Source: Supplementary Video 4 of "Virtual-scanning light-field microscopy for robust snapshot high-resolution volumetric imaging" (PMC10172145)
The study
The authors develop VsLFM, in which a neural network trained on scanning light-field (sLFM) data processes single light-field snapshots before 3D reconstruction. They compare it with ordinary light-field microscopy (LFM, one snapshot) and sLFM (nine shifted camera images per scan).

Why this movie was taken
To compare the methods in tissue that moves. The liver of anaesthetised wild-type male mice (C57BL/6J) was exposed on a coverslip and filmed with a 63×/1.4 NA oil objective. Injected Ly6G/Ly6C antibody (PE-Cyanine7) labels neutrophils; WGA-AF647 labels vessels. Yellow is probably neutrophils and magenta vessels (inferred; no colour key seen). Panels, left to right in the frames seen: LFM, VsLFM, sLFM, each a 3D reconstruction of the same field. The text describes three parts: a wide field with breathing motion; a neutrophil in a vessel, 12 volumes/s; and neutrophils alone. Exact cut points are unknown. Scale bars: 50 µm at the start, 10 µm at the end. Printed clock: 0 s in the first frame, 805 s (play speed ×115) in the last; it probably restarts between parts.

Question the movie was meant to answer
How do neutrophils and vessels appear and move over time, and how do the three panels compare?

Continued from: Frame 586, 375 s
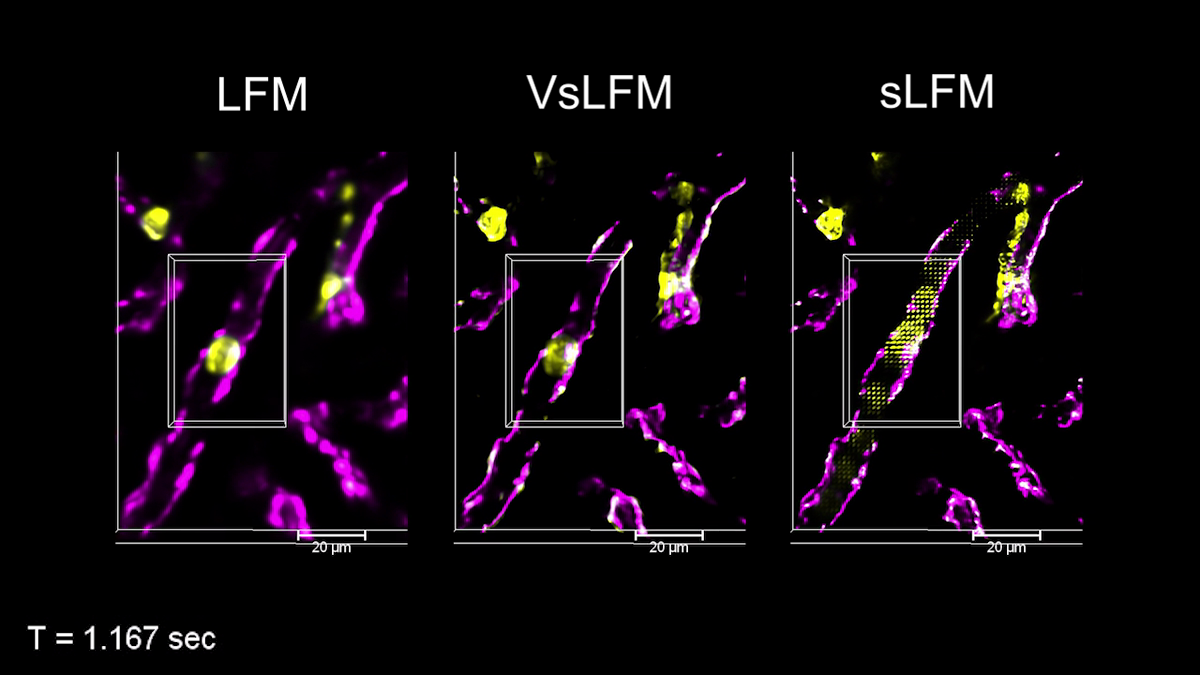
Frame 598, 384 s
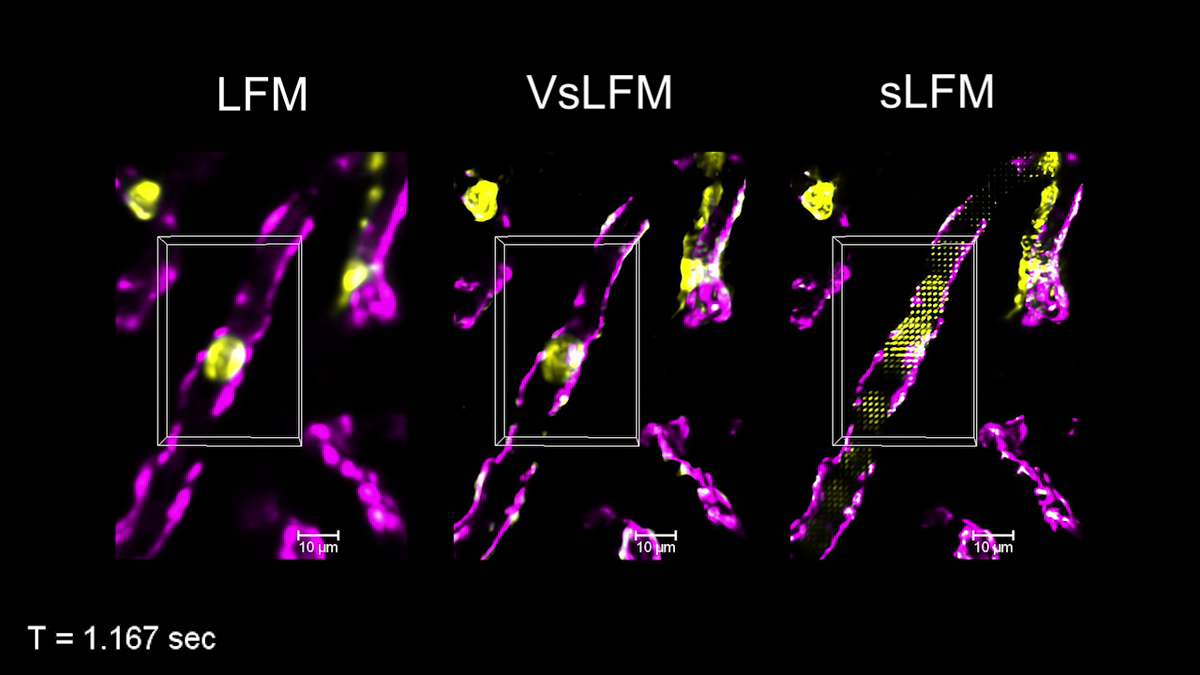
The neutrophil has not moved or arrested here: the clock stays at 1.167 s, so its enlargement is only a closer view of a cell caught in mid-transit.

At this scale the cell, about 10 µm across, nearly spans the sinusoid, with WGA-labelled endothelium close on both sides. Its label overlaps WGA along one flank, which could mean brushing contact, overlap in depth or label leakage; its fast passage argues against firm adhesion. The patchy Ly6 signal, with darker areas inside, fits antibody on the cell surface, though reconstruction could also produce that texture.

The cell's compact outline is informative too. At roughly 150 µm/s it would smear by about 12 µm over a full 83 ms volume interval, so the exposure was probably shorter, or the cell was already slowing. The densest part of the sLFM trail lies just ahead of the cell, where the first playthrough showed it nearly stop, so it mainly records time spent there.

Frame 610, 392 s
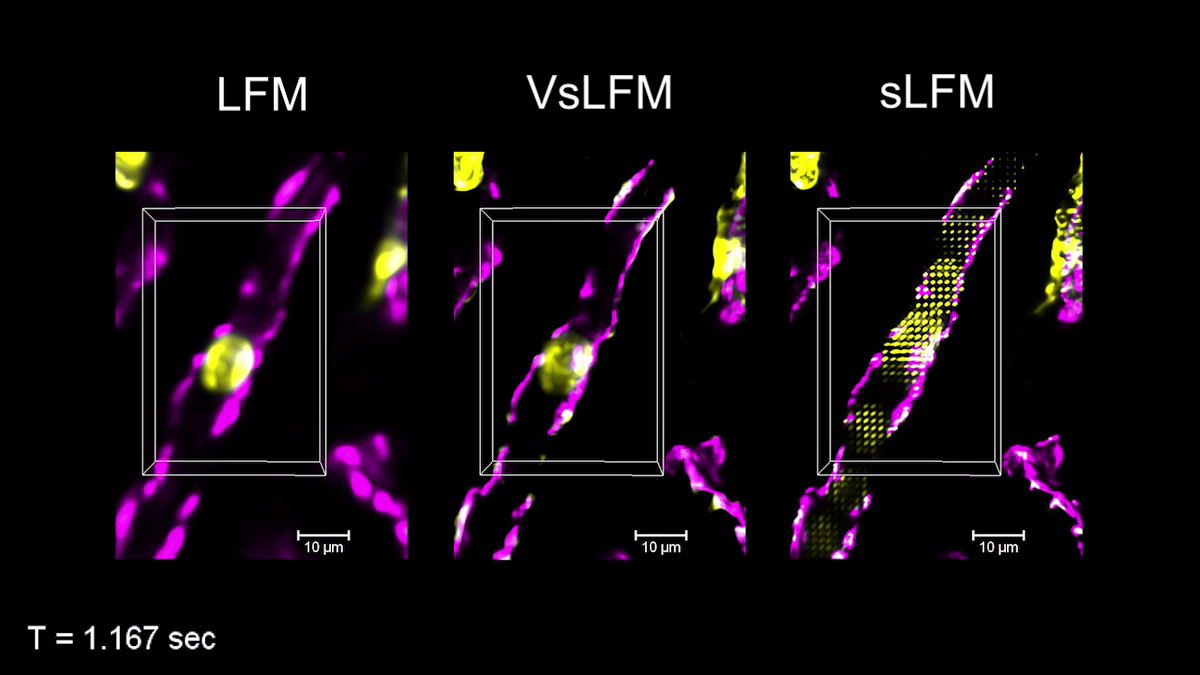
The neutrophil is still held at 1.167 s, so the closer view shows no arrest, squeezing or crawling, and the other leukocytes leave view only because the field narrows.

The enlargement does clarify how blood carried it. In sLFM, the lower part of the trail separates into cell-sized patches lying between the WGA-labelled walls, roughly 10–15 µm apart. If each patch comes from one of the nine images, about 83 ms apart, the cell travelled at roughly 120–180 µm/s, matching the earlier estimate. Further along, the patches merge, as expected where the cell nearly stopped in the first playthrough and so overlapped its own position in successive images.

The darker areas within the Ly6 signal appear in LFM as well as VsLFM, so the network alone probably did not create them; uneven surface antibody is a plausible source.

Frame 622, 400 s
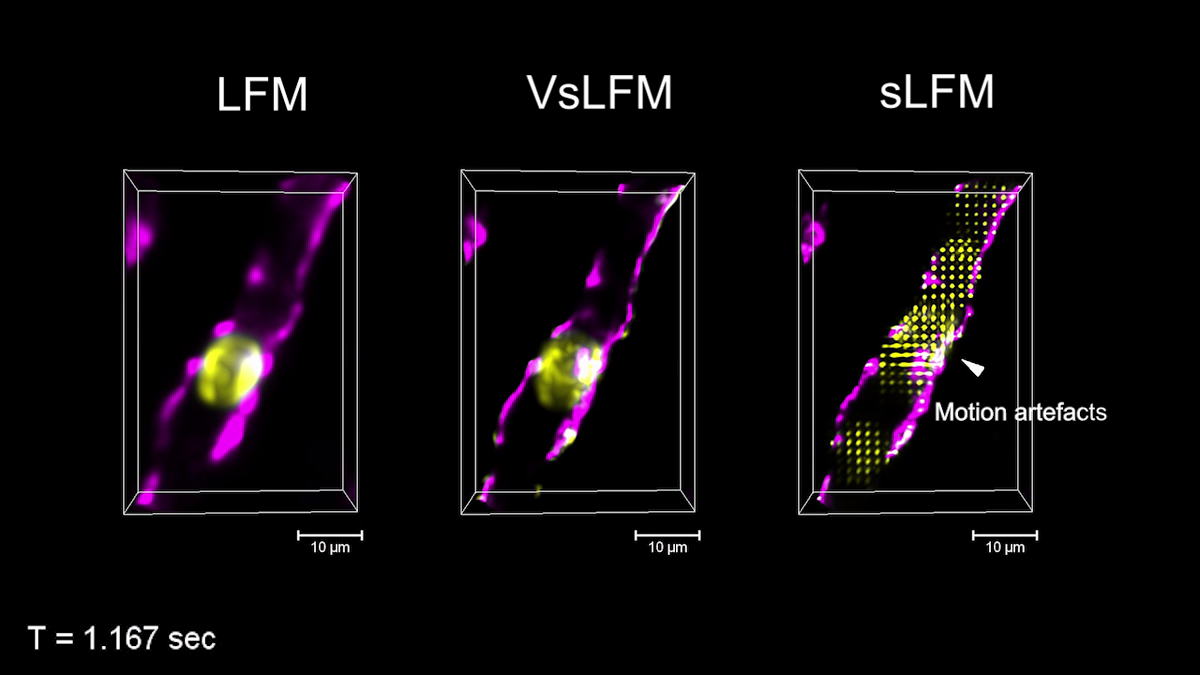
The neutrophil is still frozen at 1.167 s, and cropping to the box adds no movement, squeezing or detachment. The authors' "Motion artefacts" label, placed beside the dense middle of the sLFM trail, supports reading that trail as one moving cell rather than an elongated neutrophil or several in file.

The contrast with Part I is informative. There, the WGA-labelled vessels themselves were banded; here, both sinusoid walls run nearly unbroken beside the checkered leukocyte signal. The endothelium therefore stayed nearly still while blood carried the cell past it.

In the middle of the trail, separate dots give way to continuous stripes, as happens when the cell overlaps its own position in successive images. That fits the near-stop seen in the first playthrough, where the walls are about 7 µm apart and a WGA-labelled bulge narrows the lumen ahead of a cell about 10 µm wide. The WGA overlap on that flank does not establish adhesion.

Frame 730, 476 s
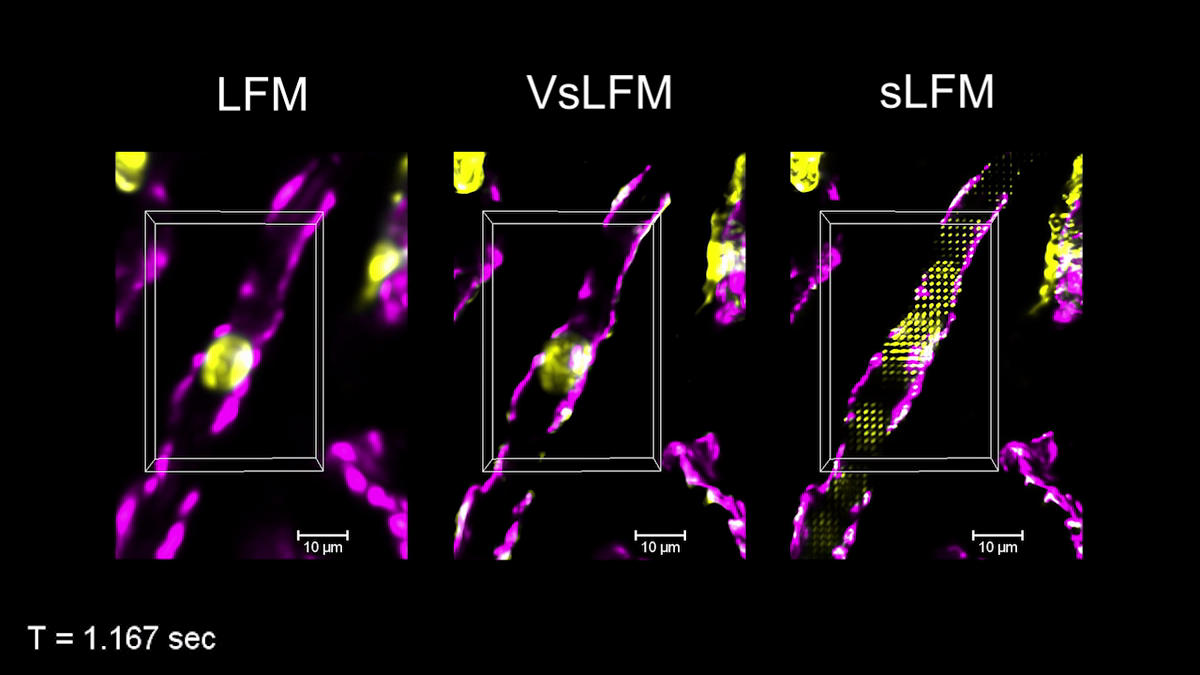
The neutrophil is still frozen at 1.167 s. The volume rocks to each side and then widens again, so no cell moved and no blood flowed here.

The tilted views help place the cell in depth. It stays rounded, about 10 µm across, and between the WGA-labelled walls from both sides, which supports a nearly spherical cell inside the lumen rather than one passing above or below the sinusoid. Its overlap with WGA also stays on the same flank, making chance alignment at different depths less likely. Close passage along the endothelium would explain this, but label leakage or limited depth resolution could too, and the modest tilt cannot show adhesion.

With the surroundings back in view, the sLFM trail continues as fainter patches between the lower walls, confirming one route along one sinusoid. In the same scan, the rounded leukocyte nearby remains compact rather than drawn into a trail, as expected if it is lodged or adherent while blood carries its neighbour.

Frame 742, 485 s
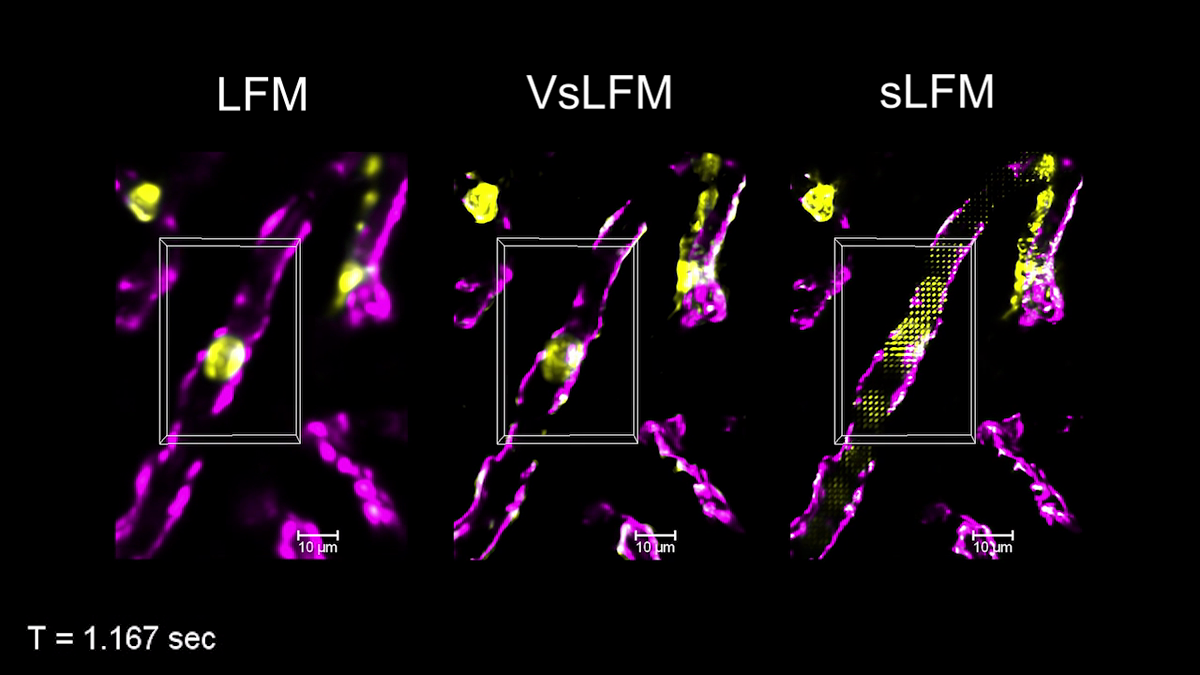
The neutrophil is still held at 1.167 s, so the widening view adds no flow or detachment, but it restores the vessels around its route.

The upper sLFM trail fades into faint dots beyond the last clear WGA-labelled walls and bends toward the top of the neighbouring leukocyte strand. The cell took this same course in the first playthrough, passing the top of the strand and leaving along the wall beyond it. The two sinusoids therefore probably meet there, as expected in the branching sinusoidal network, although crossing at different depths is possible.

The strand lies about 8 µm from a parallel WGA-labelled wall, so it may line the opposite side of a second sinusoid. It stays largely continuous in sLFM while the passing cell becomes a long checkered trail, which weakens my earlier suggestion that movement smeared it. An elongated adherent cell, or several lodged in file, now seems likelier; the compact body and separate puncta in LFM cannot settle which.

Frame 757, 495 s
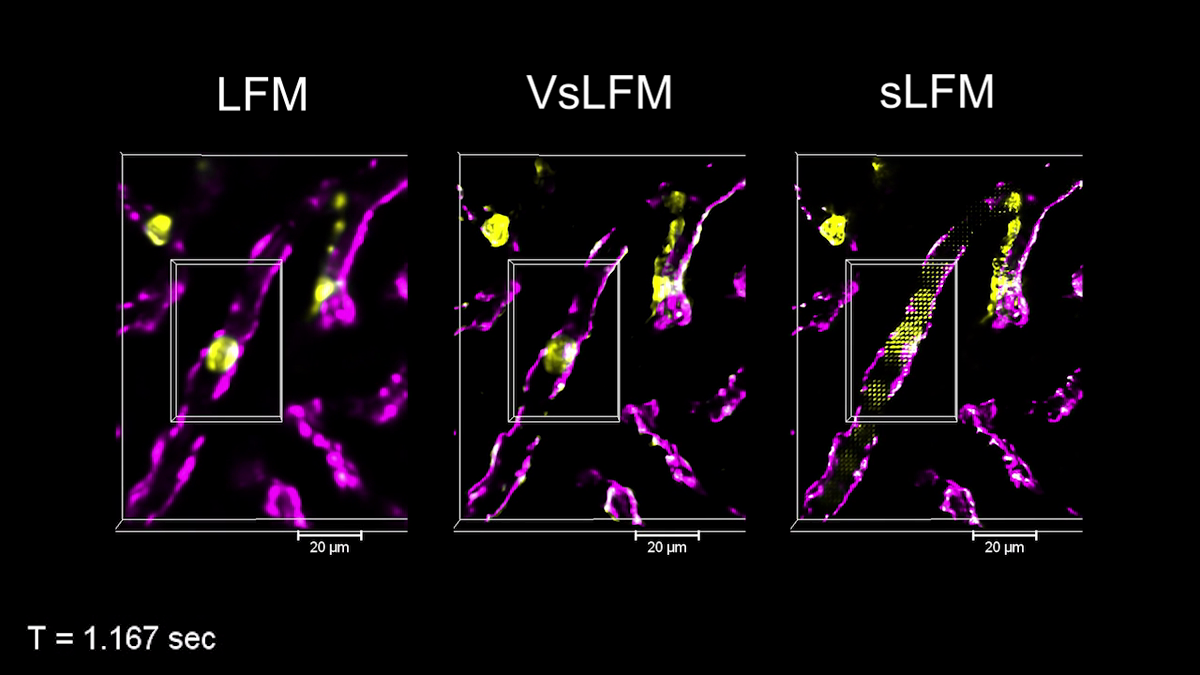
The neutrophil has still not moved: the clock remains at 1.167 s, and the view has only widened to show nearly the whole recorded volume, about 110 µm along the longer side.

More of the surrounding sinusoid is now visible, which strengthens the case for a vessel junction. The WGA-labelled wall facing the leukocyte strand curves away from it at the upper end, so the space between them opens from roughly 7 µm to 15 µm or more, close to where the sLFM trail fades. That geometry fits two sinusoids merging, with the strand lying along the side between them, and the first playthrough showed the cell leaving through this opening along the curved wall. Unlabelled stretches of wall still leave crossing at different depths possible.

A small Ly6G/Ly6C signal also appears near the upper edge, dim in LFM. It stays compact in sLFM, so it is probably stationary, perhaps part of a lodged cell or antibody-bearing debris.

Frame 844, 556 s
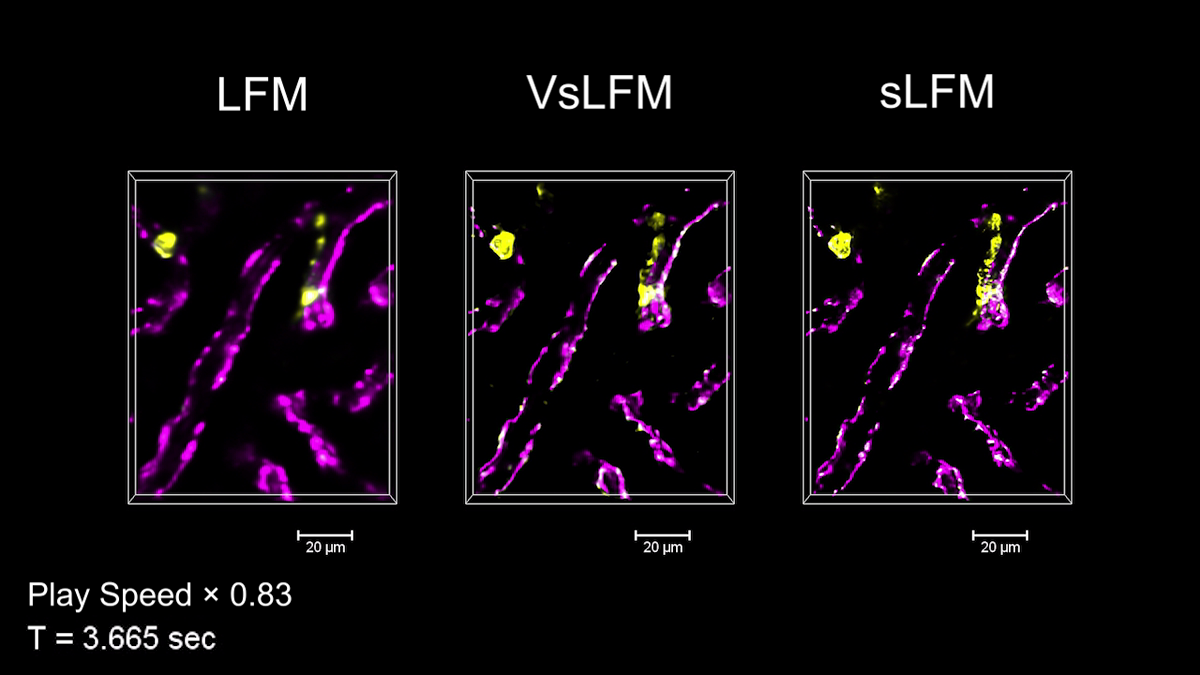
Blood completes the neutrophil's transit and clears it from the sinusoid, but the cell first nearly stops. It advances about 5 µm between 1.167 and 1.260 s, then only about 3 µm by 1.42 s (13–24 µm/s), before blood carries it off again at 90–170 µm/s. My steady 150 µm/s therefore does not hold for the whole route, and the dense middle of the sLFM trail records this pause. The pause falls where the walls draw in from 8–10 µm to about 7 µm and a WGA-labelled bulge projects inward. The cell then becomes oval, about 9 by 14 µm near 1.6 s, so slowing while it deformed to enter the narrower stretch is the likeliest reading; brief adhesion or pulsing flow remains possible. Timing uncertainty of one volume limits the short-step speeds.

At about 1.83 s the cell covers the top of the leukocyte strand, by 2.0 s it lies against the curved WGA-labelled wall beyond, and by 2.06 s it is gone. The sLFM trail arcs along the same course, so the two sinusoids probably join.

Through 3.665 s no other whole labelled cell passes. Walls, strand and the other rounded leukocyte stay put, consistent with adherent or lodged cells that this flow does not dislodge.

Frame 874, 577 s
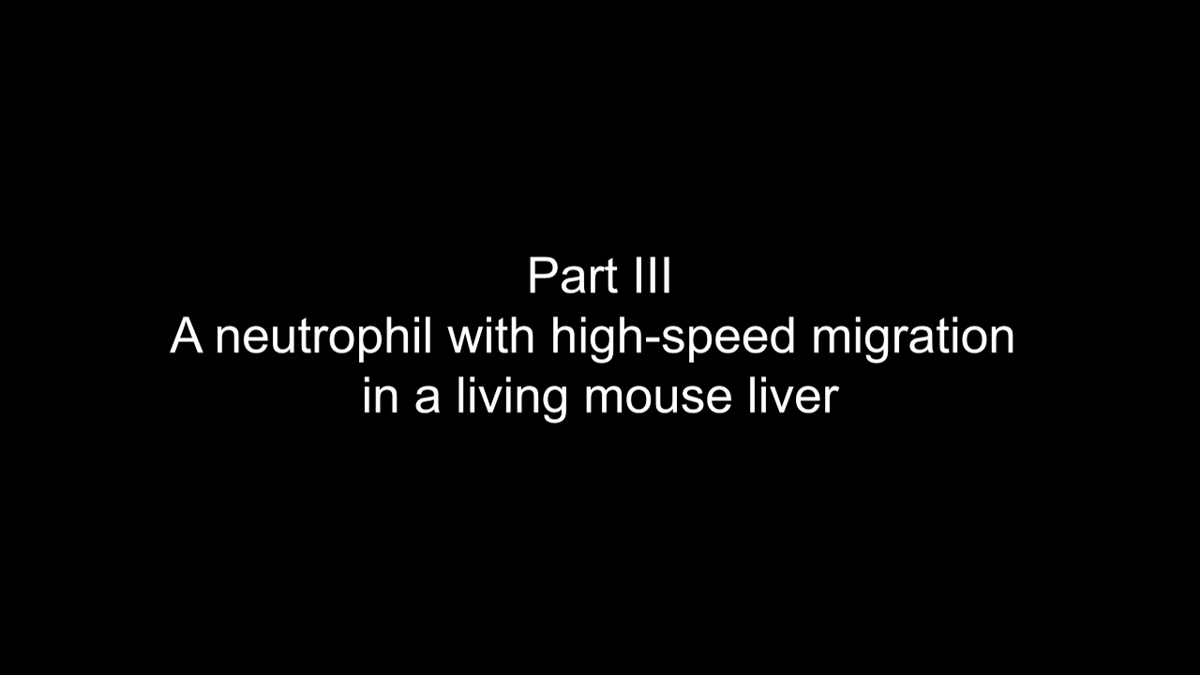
The liver is out of view behind another title card, so no cell behaviour can be read now. Part II ended at 3.667 s with the sinusoid walls, the rounded leukocyte and the strand unchanged, and no further labelled cell passed.

The card's "high-speed migration" is the authors' description and probably means something different from the blood-borne transit just seen. The last part plays at ×115 and its clock reaches 805 s, a timescale suited to crawling. In other studies neutrophils crawl at roughly 10–20 µm per minute, pushing a front forward by actin assembly and pulling in the rear by myosin contraction; that is hundreds of times slower than the passing cell here. A crawling cell should be polarised, change shape and keep a persistent or turning path. At that speed it would shift only about 0.1–0.3 µm during a 0.75 s sLFM scan, so strong banding would point to tissue motion, rapid local shape change or slower scanning.

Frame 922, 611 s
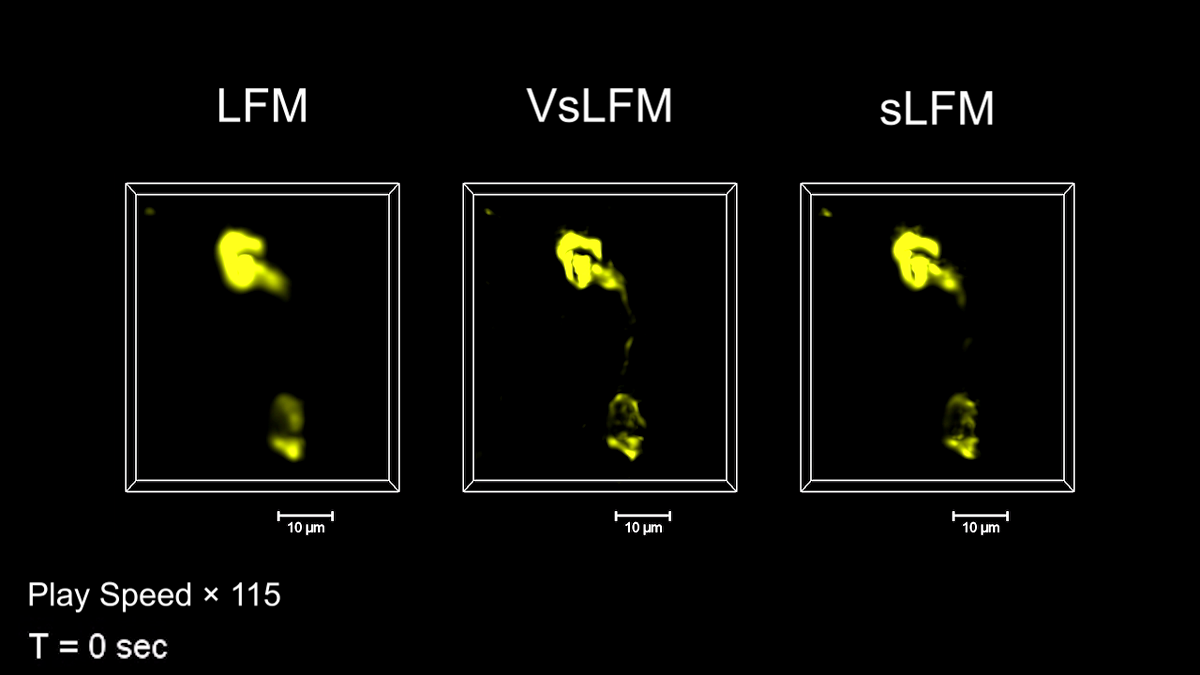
A new recording starts here, at 0 s, with two Ly6G/Ly6C-positive bodies, probably neutrophils, but no movement can be read yet. The upper one is far from round: a bright, hooked body about 8 by 10 µm, with a dark cleft and a tapering extension toward the lower one. That asymmetry fits a polarised cell. The lower body, about 6 by 12 µm, is dimmer, with a labelled rim, dark interior and brighter far end, as expected for surface antibody.

In VsLFM a thin, broken strand spans much of the roughly 18 µm between them. It could be a membrane tether or retraction fibre left by a crawling cell, shed material, or a link between parts of one very stretched cell. sLFM shows only a faint patch of it and LFM none, so its continuity is uncertain.

Neither body is banded in sLFM, consistent with slow cells and fairly still tissue. Without WGA displayed, their position relative to sinusoid walls is unknown.

